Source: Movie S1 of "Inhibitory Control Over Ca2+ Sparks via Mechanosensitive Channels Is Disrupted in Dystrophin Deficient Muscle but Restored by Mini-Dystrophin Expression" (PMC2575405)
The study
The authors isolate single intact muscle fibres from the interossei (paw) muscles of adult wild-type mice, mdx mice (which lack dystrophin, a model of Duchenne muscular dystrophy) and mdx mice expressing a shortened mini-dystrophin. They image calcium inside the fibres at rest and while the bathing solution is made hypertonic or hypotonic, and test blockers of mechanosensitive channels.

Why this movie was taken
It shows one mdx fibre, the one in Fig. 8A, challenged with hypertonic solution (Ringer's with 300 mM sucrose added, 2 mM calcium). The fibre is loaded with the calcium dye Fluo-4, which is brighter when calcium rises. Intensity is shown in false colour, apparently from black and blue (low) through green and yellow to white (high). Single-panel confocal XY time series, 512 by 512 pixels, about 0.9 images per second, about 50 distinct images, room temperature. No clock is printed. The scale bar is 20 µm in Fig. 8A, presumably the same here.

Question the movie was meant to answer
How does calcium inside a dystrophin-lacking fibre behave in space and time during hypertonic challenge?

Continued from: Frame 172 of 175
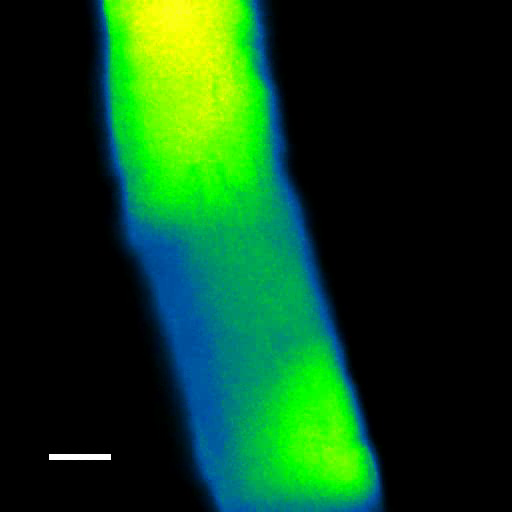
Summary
In this dystrophin-lacking fibre, calcium repeatedly leaves the SR, probably through ryanodine receptors, and is then cleared, probably by SERCA and buffers. Times assume 0.9 images per second, counted from movie start. The first release was already under way at 0 s. The core focus then fired six more times, with half-rises near 9, 18, 27, 35, 43 and 51 s, so the interval shortened from about 9.6 to 7.9 s. Fronts ran at roughly 12–20 µm/s if the bar is 20 µm, and in completed rounds each segment cleared within seconds.

The early releases died out before crossing the far stretch, although calcium rose along one edge of it. From about 31 s the far stretch fired strongly, repeating near 40 and 49 s. Each time calcium rose along one flank, then crossed to the opposite sarcolemma while the first flank cleared.

The focus ran down. Its first three peaks reached saturation over a shrinking area, and the next four fell to roughly 94, 86, 80 and 75% of the display range, while calcium between releases stayed nearly level and front speed held. The fibre's outline seemed to swell where calcium rose, but brighter dye alone accounts for it to within about half a micrometre in most places, so the movie shows no clear contraction.

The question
The movie answers this partly. It clearly shows recurrent, propagating, reversible calcium waves rather than one uniform, sustained rise. Frames 1 and 68 show the focus firing; 86, 111, 136 and 165 show new rises there; 104, 129 and 158 show recruitment of the far stretch; 111, 136 and 172 show its transverse crossing. Two regions cycle out of phase.

It does not show a resting baseline, when sucrose arrived, or a wild-type or mini-dystrophin fibre, so neither osmotic stress nor dystrophin loss can be named as the cause. For comparison, in intact mouse fibres osmotic stress is reported to evoke sparks restricted to the fibre periphery (PMC3184157); here calcium waves cross the whole core. Without blockers or calcium-free solution, membrane entry and SR release cannot be separated. Fluo-4 intensity is uncalibrated and may also rise as water leaves, though no narrowing was seen.

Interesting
1. The focus fires faster as it fires smaller. If SR reloading sets the interval, a smaller release would need less refilling; ryanodine-receptor recovery is an alternative. I am confident of the trend, less so of its cause. Bleaching or focus drift alone should also have dimmed the fibre between releases, which stayed nearly level. An SR-calcium indicator, partial SERCA inhibition and caffeine at the end would test this.

2. The far flank keeps its own time. It rises about every 9 s, against about 8 s for the later focus, so its delay behind the focus grows from about 2 to 6 s between the third and sixth releases. That suggests a separate oscillator, not a relay driven only by each pulse. Images are 1.1 s apart, so a longer, faster recording should confirm the drift.

3. A subsarcolemmal streak brightened ahead of the front in the second, third and fourth rounds, starting about 25 µm farther along the same flank in the third than in the second, and was not resolved later. That flank may hold membrane-entry sites or sensitive SR. The direction of crossing is clear; the trigger is uncertain. Fast line scans across the fibre, with calcium removal or mechanosensitive-channel blockers, could separate these.

